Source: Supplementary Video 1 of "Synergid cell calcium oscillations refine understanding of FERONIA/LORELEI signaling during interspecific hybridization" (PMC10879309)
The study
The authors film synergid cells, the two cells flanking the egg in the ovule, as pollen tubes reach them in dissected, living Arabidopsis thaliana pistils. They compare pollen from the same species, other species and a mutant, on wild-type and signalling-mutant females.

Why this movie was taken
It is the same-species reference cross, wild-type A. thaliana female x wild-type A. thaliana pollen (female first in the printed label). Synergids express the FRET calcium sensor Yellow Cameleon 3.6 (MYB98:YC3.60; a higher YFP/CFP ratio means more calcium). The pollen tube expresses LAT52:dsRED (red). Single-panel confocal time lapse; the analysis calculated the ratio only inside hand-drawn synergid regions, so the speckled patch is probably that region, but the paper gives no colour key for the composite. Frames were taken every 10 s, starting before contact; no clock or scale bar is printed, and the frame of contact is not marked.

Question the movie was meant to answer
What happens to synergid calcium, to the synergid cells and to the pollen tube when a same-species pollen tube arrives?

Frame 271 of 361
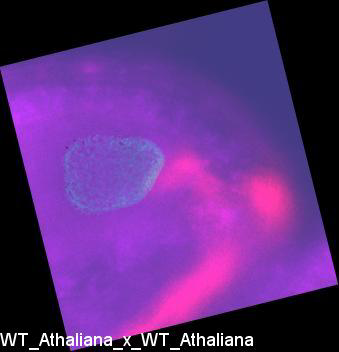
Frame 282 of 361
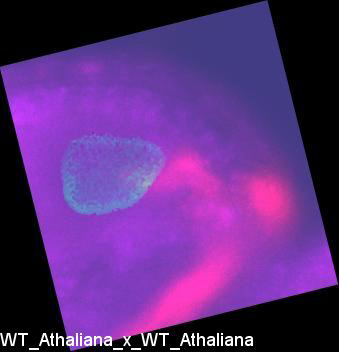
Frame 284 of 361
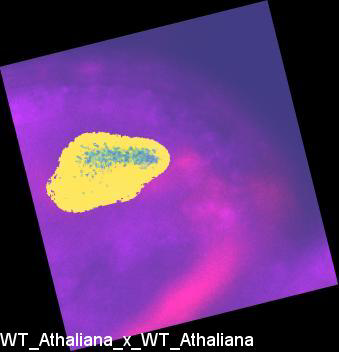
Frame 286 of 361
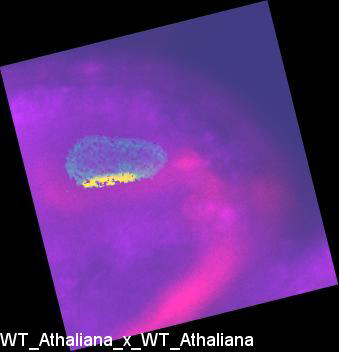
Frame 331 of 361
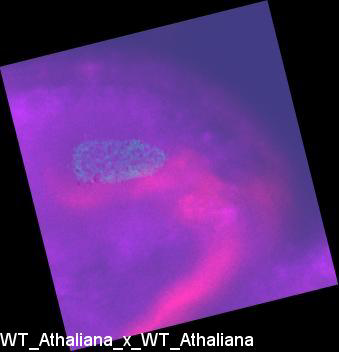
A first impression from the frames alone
The discharge surge first saturates at the far end, opposite to the usual pulse polarity. Frames: most earlier pulses are strongest at the tube-facing end, but at 47.0 min, as dsRED drops in the first tube, saturation appears first at the far end and fills nearly the whole region 10 s later. Inference: the true tube apex probably lay deep beside or within the receptive synergid, so membrane failure began there. A calcium wave released from the far end, or loss of CFP or dsRED bleed-through where cytoplasm was ejected, could give the same picture. The site matters because it may mark where rupture happens relative to the egg and central cell.

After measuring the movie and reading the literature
Final calcium surge seen first at far end
In the one pollen tube burst filmed here, the calcium signal first hits its display maximum at the far lower corner of the synergid patch, but the tube's red contents flood the same area and are subtracted in the calculation, so that corner cannot be read as the place of rupture.

The deciding test, separate CFP, YFP and dsRED traces, cannot be run on this colour composite, and only one discharge was filmed. What follows is one event.

As a same-species pollen tube meets the synergids, calcium pulses for about 47 minutes, and 39 of 40 pulses before the burst are stronger at the tube-facing end. The final event looks different. In frame 283 only the far lower corner reaches the display maximum; ten seconds later nearly the whole patch does. The far-corner index goes 0.32, 0.60, 0.98 over frames 282 to 284; the tube-facing end 0.35, 0.38, 0.74. The reader saw this correctly.

The step to 'rupture began at the far end' is weaker. By frame 283 the tube hook had lost roughly 80-95% of the red it would lose, so the opening fell unseen between two frames. Before it, a red spot brightened on the lower flank about half-way along the patch (63 to 79 units, frames 273 to 282). The readable red plume at 283 is also strongest at mid-length, though red under the yellow corner cannot be read. This fits the reader's milder idea, a tube tip lying deep along the receptive synergid, and suggests a burst at mid-flank that sprayed to the far end (inference).

Why the corner saturates first stays open. The authors subtract pollen red from the sensor channels before dividing; where red floods a dim rim, the denominator can collapse. Against this, red-rich interior pixels rose only modestly, and the red-ratio correlation, 0.50, barely beats nulls of up to 0.41. A true rise plus this arithmetic is my preferred account.

The surviving cell gives firmer evidence. Its pixels, where almost no red settles, go 0.26, 0.30, 0.82 in 282-284, so its surge is probably real. The pixels that later vanish rise sooner (0.35 to 0.50 at 283), but they are the flooded ones and were already higher, so a true lead of the receptive cell is not established. The authors call the two peaks concurrent.

Five other movies were opened and none is reported to burst, so repetition is untestable. In the O. pumila movie a saturated spot switches ends between frames 119 and 120 without discharge, so an opposite-end spot alone is no mark of rupture.

Fig. 2F very probably plots this cell, as region averages without within-cell order. The main earlier calcium paper was unavailable, so prior description is possible. The result refines a known surge and is of modest interest.

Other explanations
1. Mainly a display or arithmetic artefact (red subtraction plus CFP loss at the dim rim). FOR: the macro subtracts pollen red from the sensor channels; the yellow is a thin rim; the lower half then vanishes. AGAINST: the red-rich interior is not saturated. About 25% as sole cause of the corner.
2. Tube ruptured at the far end itself (reader's strong form). FOR: yellow and red at the far end at 283; red pools there afterwards. AGAINST: mid-length red spot before the burst; readable plume maximum at mid-length; 283 follows most of the discharge. About 10%.
3. Calcium wave started at the far end inside the synergid. FOR: earlier pulses had the opposite polarity; lower-far rim rises slowly in 277-282 (0.27 to 0.32). AGAINST: no frame catches a moving front; the tube-facing end was raised too. About 8%.
4. Scan order within frame 283. FOR: hook loss rises from about 0.80 in upper rows to 0.95 in lower rows. AGAINST: the neck in upper rows already shows complete loss (1.05). About 2%; slow-scan direction and channel order are not stated, so untested.

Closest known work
Nearest opened: PMC10879309 (source) - same event, final surge at burst with peaks in both synergids called concurrent; left over is only the order of saturation inside the patch, in 1 event. PMC8622735 (review, opened): the tube penetrates the synergid, then bursts inside it; no calcium map. PMC4143946 (Denninger et al. 2014, cited by the source for the burst-linked final rise): tried, not in the open collection, so its spatial detail is unchecked and could already contain this. PMC4412406 and PMC3836714 (search results only): reception and rupture mutants. Ngo et al. 2014 and a report, recalled but not found, that tubes enter away from the filiform apparatus are leads only.

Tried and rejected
A fixed hand-drawn outline as the patch edge: rejected, the visible patch grows at the far side at 284 and shrinks by 286. Red-ratio correlation as proof of bleed-through: rejected, nulls reach 0.41. Block-wise red-drop detector across movies: it found the burst in the main movie, but the myb movie gave drops as large (-111 to -115 against -100), so it cannot prove absence. Scan order as sole cause: not supported. Red decomposition inside saturated pixels: unreliable, so not used. Not run: lower-versus-upper lag in the 40 earlier pulses, which would show whether a one-frame lag is ordinary.

